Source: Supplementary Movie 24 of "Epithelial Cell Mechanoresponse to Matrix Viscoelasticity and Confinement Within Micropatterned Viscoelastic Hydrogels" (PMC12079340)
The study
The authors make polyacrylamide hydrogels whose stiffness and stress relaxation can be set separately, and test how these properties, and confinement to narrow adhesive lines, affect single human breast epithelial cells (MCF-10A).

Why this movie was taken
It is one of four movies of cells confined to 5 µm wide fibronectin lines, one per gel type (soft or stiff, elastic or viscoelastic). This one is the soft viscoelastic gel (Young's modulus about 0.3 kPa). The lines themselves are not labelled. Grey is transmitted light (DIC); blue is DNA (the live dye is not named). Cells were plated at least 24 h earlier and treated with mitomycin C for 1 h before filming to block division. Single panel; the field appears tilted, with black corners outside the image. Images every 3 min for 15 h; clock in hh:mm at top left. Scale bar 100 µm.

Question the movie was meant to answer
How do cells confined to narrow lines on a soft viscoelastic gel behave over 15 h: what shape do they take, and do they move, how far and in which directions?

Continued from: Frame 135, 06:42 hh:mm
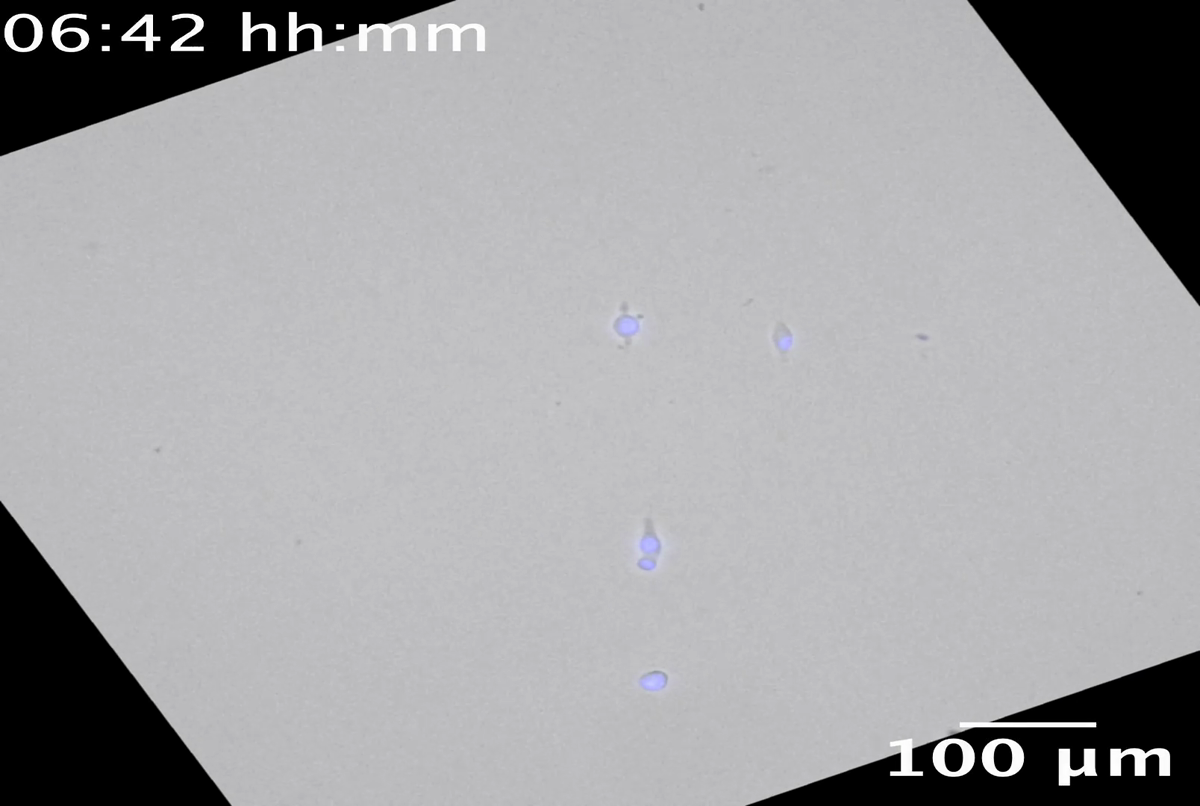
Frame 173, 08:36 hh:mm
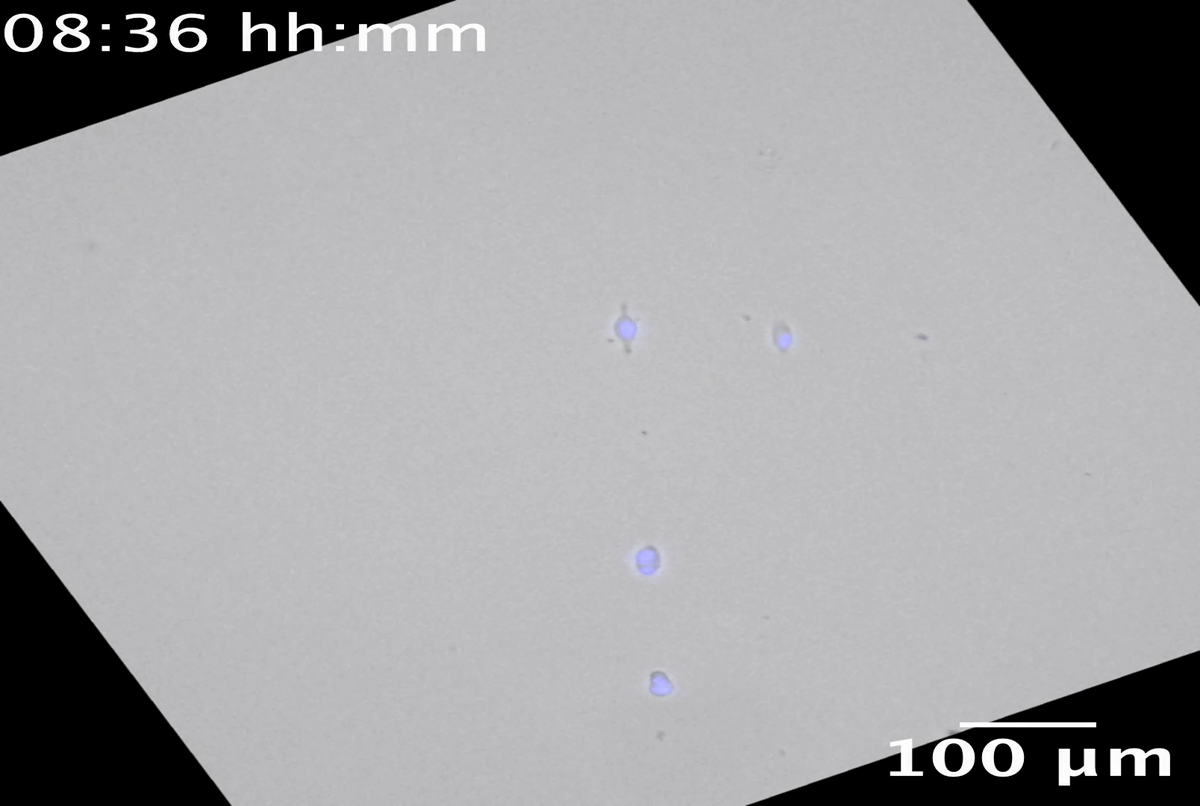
The larger cell of the touching pair abandons its new polarity, so its long process never becomes migration. Its companion first moves about 6 µm further away by 07:27, leaving a thin neck between the two, whose DNA signals are then about 30 µm apart. The long process's tip holds fairly steady until about 07:57, then retreats about 25 µm to the body by 08:36. The nucleus shifts about 14 µm back toward the companion, fastest after 07:57. This order fits front adhesions failing under contractile pull while the companion side keeps its grip. By 08:36 the two bodies share one compact outline but still show two separate DNA signals. Cadherin contacts could hold them together, but overlap, engulfment or fusion cannot be excluded.

The blunt cell elongates and turns: oblique at about 07:27, it swings onto the line axis between 07:57 and 08:18, gaining a waist with a DNA lobe on either side, and shifts about 6 µm. With no process to steer it, it is probably pivoting on a weak attachment rather than crawling; a lobed nucleus, two nuclei or two cells would all fit.

The motile cell stalls, shifting only a few micrometres and remaining about 35 to 45 µm long. The formerly tapered cell keeps fine processes at both ends.

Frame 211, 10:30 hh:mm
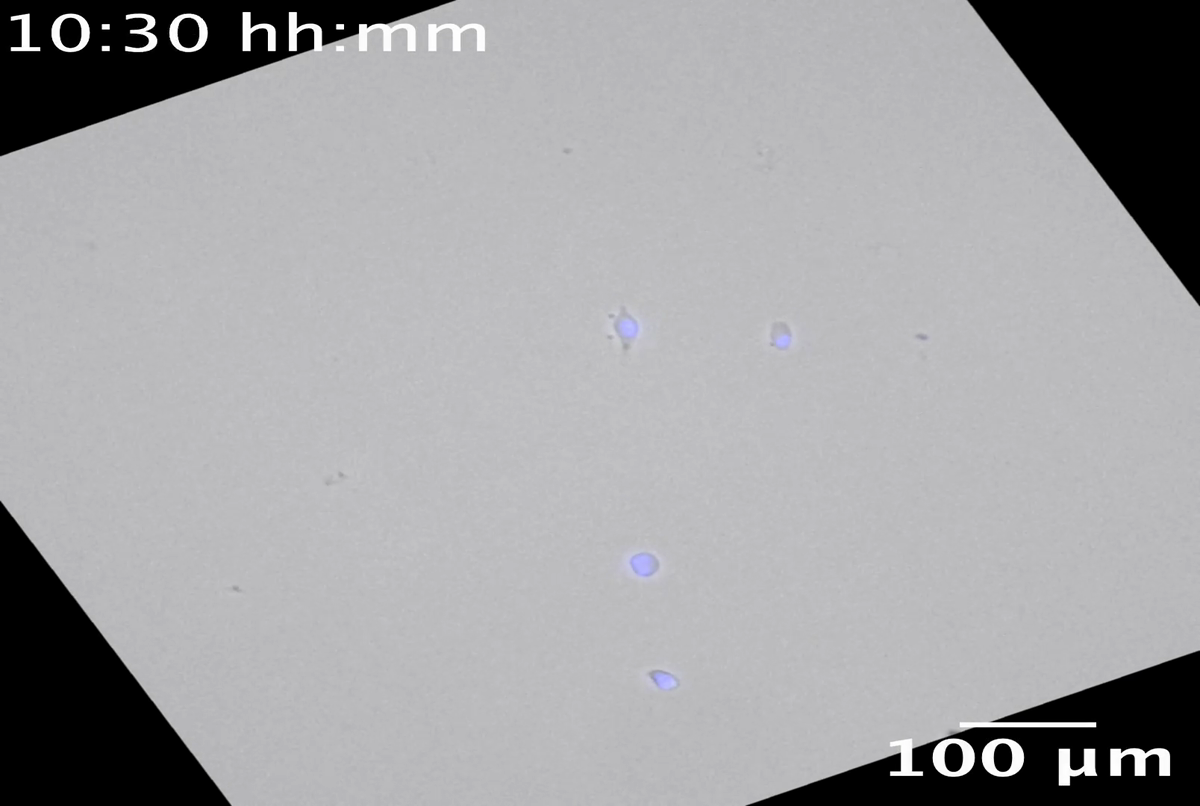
The compact cells keep changing shape, but none turns this into clear migration along its line. The blunt cell loses its waist by 08:54 and swings off the line axis to an oblique position, leaning the opposite way from before. By 09:15 it has a pointed, DNA-poor end, shortens around 09:33, then tapers again to about 25 µm by 10:30. The repeated taper suggests active protrusion or uneven contraction, so pivoting alone, as I proposed, now seems too passive. Pointing off the line, though, it gives no useful traction, and its centre shifts only about 5 µm.

The touching pair draws into one smooth oval by 09:15, about 17 by 22 µm, and stays so. Its DNA signal still has a larger and a smaller lobe, so two bodies probably persist inside the single outline. Loss of grip at both ends would let cortical tension draw it in; overlap, engulfment and fusion of the cells remain unresolved.

The motile cell remains stalled, its nucleus at one end, while the cytoplasm beyond becomes shorter and blunter by 10:30, probably because that end is losing extension. The formerly tapered cell stays put with short processes at both ends.

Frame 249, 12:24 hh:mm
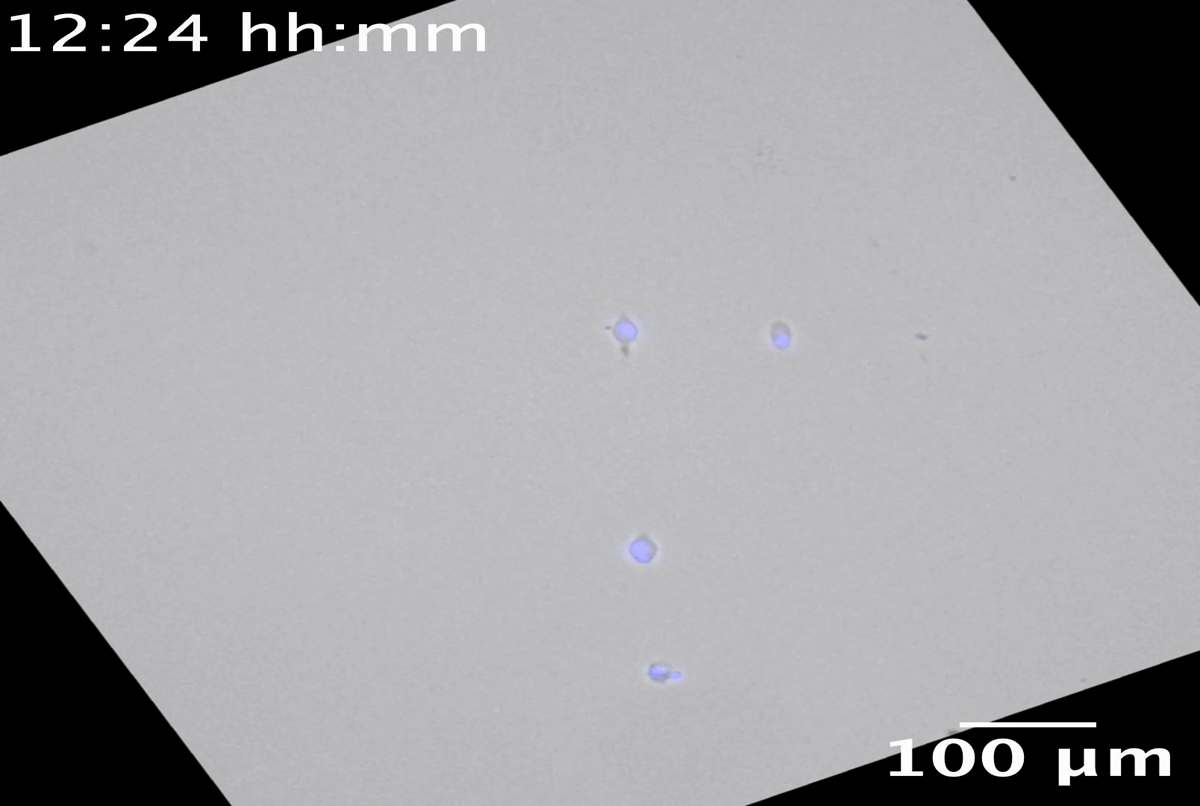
The blunt cell now buds off part of its DNA instead of simply changing shape. It withdraws its taper by 10:48, tapers once more around 10:54, and rounds by 11:00. Its DNA stays a single compact mass until 11:18. At about 11:21 a small DNA-positive lobe pushes out at one side, and it persists to 12:24 about 15 µm from the main mass. Meanwhile the rest of the cell becomes uneven, with a pale, DNA-poor swelling at one end and a dark, ragged edge at the other. Early apoptotic blebbing and fragmentation would fit, perhaps after mitomycin damage or weak adhesion; nuclear herniation is an alternative. Its earlier tapering may therefore reflect failing health as much as probing.

The rounded pair creeps about 14 µm along the line axis, steadily and without a long process, so my statement that none of the compact cells advances along its line no longer holds. A small pointed cap shows at its leading side only by 12:24. Low, short-lived grip, or passive slipping, could produce this slow motion.

The motile cell remains stalled, with its nucleus at one end. The formerly tapered cell stays anchored by its short processes.

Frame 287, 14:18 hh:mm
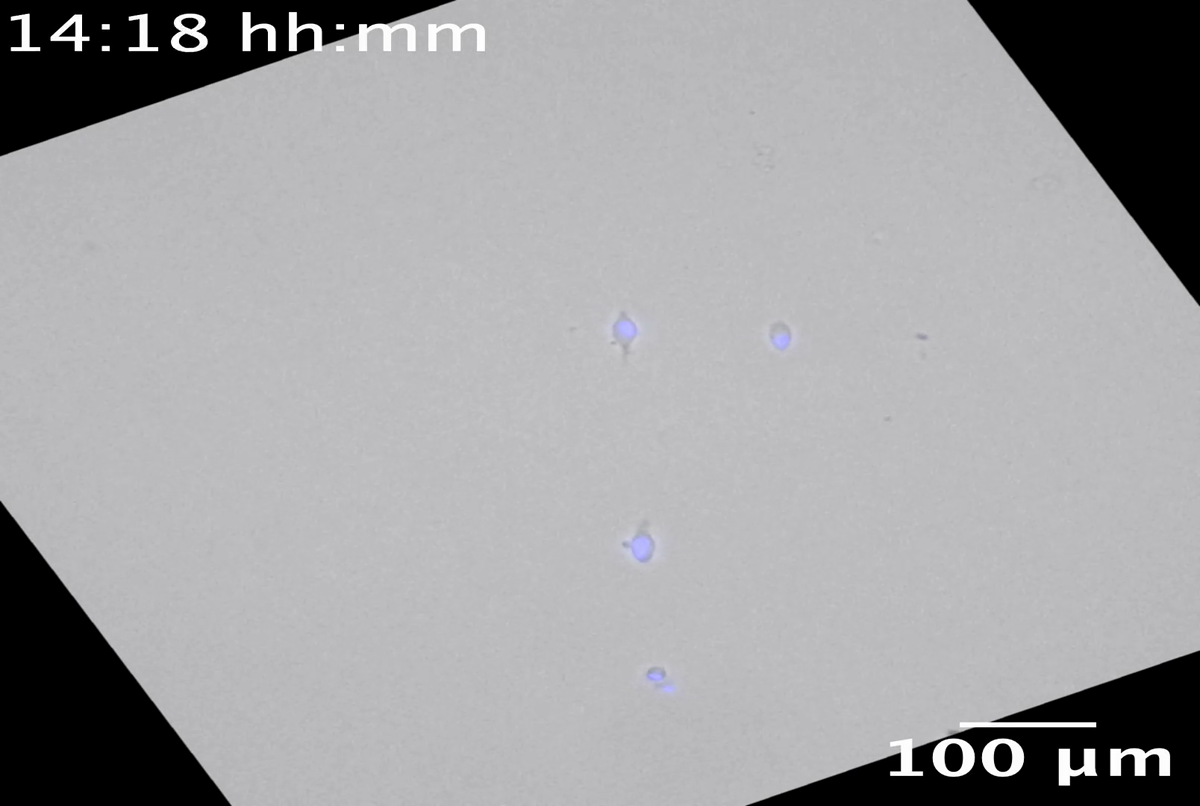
The dying-looking cell, formerly blunt, deteriorates further. Its DNA-positive lobe swings from beside the body to an oblique position by about 13:15, but stays roughly 14 to 18 µm from the main DNA mass. The body shrinks to a compact ball of about 13 to 15 µm, and the lobe's material turns ragged and faint in transmitted light. Shrinkage with DNA split between unequal pieces strengthens apoptotic fragmentation over simple nuclear herniation, though no death marker is present and a failed, unequal division remains possible.

The rounded pair instead regains polarity. Its cap grows into a faint process along the line by about 12:50, ahead in the direction of its creep. The body advances another 7 µm by about 13:15, then stops while the process stays out, and its DNA signal lengthens along the same axis by 14:18. New grip is probably forming without enough traction to keep pulling the body forward.

The formerly tapered cell is two-ended, about 50 µm long, and stays put, consistent with balanced pulls. A dark dot slides down its side without changing the cell's shape, and a similar dot settles beside the pair by 14:06. Both are probably attached particles rather than protrusions.

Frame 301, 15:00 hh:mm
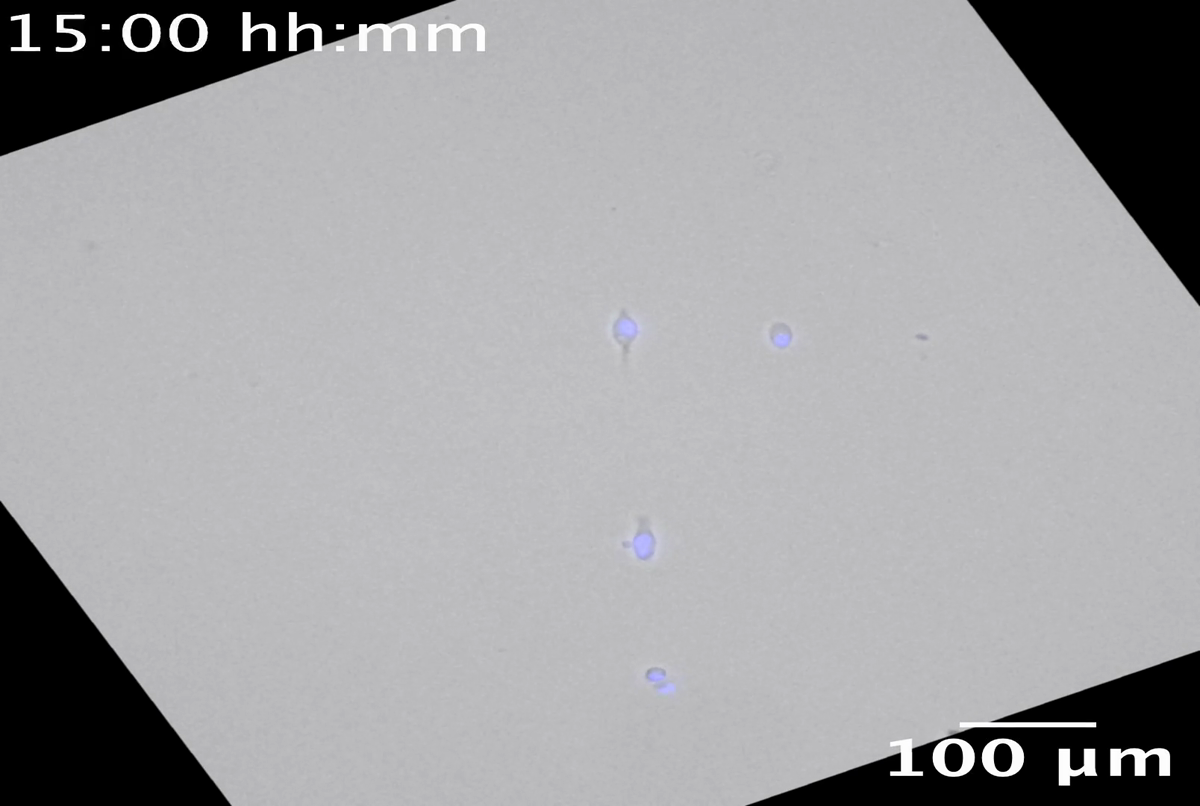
The rounded pair is building a firmer front but not yet travelling. Its process broadens to a blunt tip by about 14:39 and keeps that form. The DNA signal shortens briefly, then is drawn out along the line again by 15:00, shifting only about 3 µm. Probably the new end has gained adhesion and pulls the body into line, but not hard enough to free the rear.

The formerly tapered cell still holds both ends, one process thinning and lengthening by a few micrometres to make the cell about 55 µm long. The dark dot at its side is gone by 14:45, which fits a particle coming loose. The motile cell shortens a little further, to about 27 to 30 µm, its nucleus still at one end, so its cytoplasm remains lopsided although its processes have gone. The dying-looking cell's two pieces stay close together without further breakup.

Over 15 h, then, these cells keep narrow bodies aligned with the lines. Those that move do so in short, reversible steps along the line, suggesting grip that forms but seldom lasts.

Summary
On a 5 µm fibronectin line, a cell can gain traction only along one axis. Its two ends probably compete through integrin adhesion, actin protrusion and myosin pull (none labelled), on a gel that is soft and yields. One cell became motile at about 00:12, stretched to a spindle of 70 µm or more by 01:00 to 01:15, then recoiled to about 40 µm by 01:39 after its tail gave way at 01:24. It reversed four times between 01:39 and 05:06, stalled after about 06:42 and ended as a short oval. The tapered cell slid along its line by 03:09, then stayed anchored by processes at both ends. The touching pair extended a process at 05:45, lost it by 08:36, drew into one oval by 09:15, crept along the line from 10:30 to 13:15 and regained a process, blunt by 14:39. The blunt cell never put a process along its line, and its DNA split into unequal pieces from about 11:21, probably as it died.

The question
The movie answers partly. Bodies stay about 15 µm wide. Lengths along the shared axis range from about 16 by 25 µm for the blunt cell to about 45 to 57 µm for the tapered cell during most of the movie; only one cell becomes a long spindle, and only temporarily. (The display is about 1.5 times too wide, so along-line lengths look shorter than they are.) Movement is intermittent and reversible. Between 00:00 and 15:00 the motile cell's nucleus gains about 38 µm after well over 100 µm of back-and-forth, and the tapered cell about 24 µm, in opposite directions along the line axis. The pair's combined DNA signal ends about 14 µm from its start, and the blunt cell barely moves. A fixed speck shows this is not field drift. Four cells or pairs, one probably dying, unseen lines and no comparison gel here mean the movie cannot show that viscoelasticity causes this behaviour.

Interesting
First, the motile cell's body jumped only after its tail let go: the tail snapped in between 01:21 and 01:24, and the nucleus advanced between 01:27 and 01:39. Rear adhesion failure may therefore limit its steps. I am fairly sure of the order, but not of the mechanism. Labelled paxillin with traction microscopy, plus myosin inhibition, would test it.

Second, the motile cell's broad cytoplasm stays on the same side of its nucleus throughout the movie, whichever way the cell travels, and even after the processes have gone. Its internal polarity may therefore not set its direction, which could depend instead on which end keeps its grip. I am fairly sure of the position and unsure of its meaning. Labelling the centrosome and disrupting nucleus–cytoskeleton links would help.

Third, the pair becomes one smooth outline by 09:15, then moves and polarises as a unit, although its DNA signal still shows a larger and a smaller lobe for hours. Adhesion or engulfment seems likelier than mixing of the two nuclei, but fusion of the cells cannot be excluded. Membrane dyes of two colours, confocal sections and E-cadherin blocking would distinguish them.

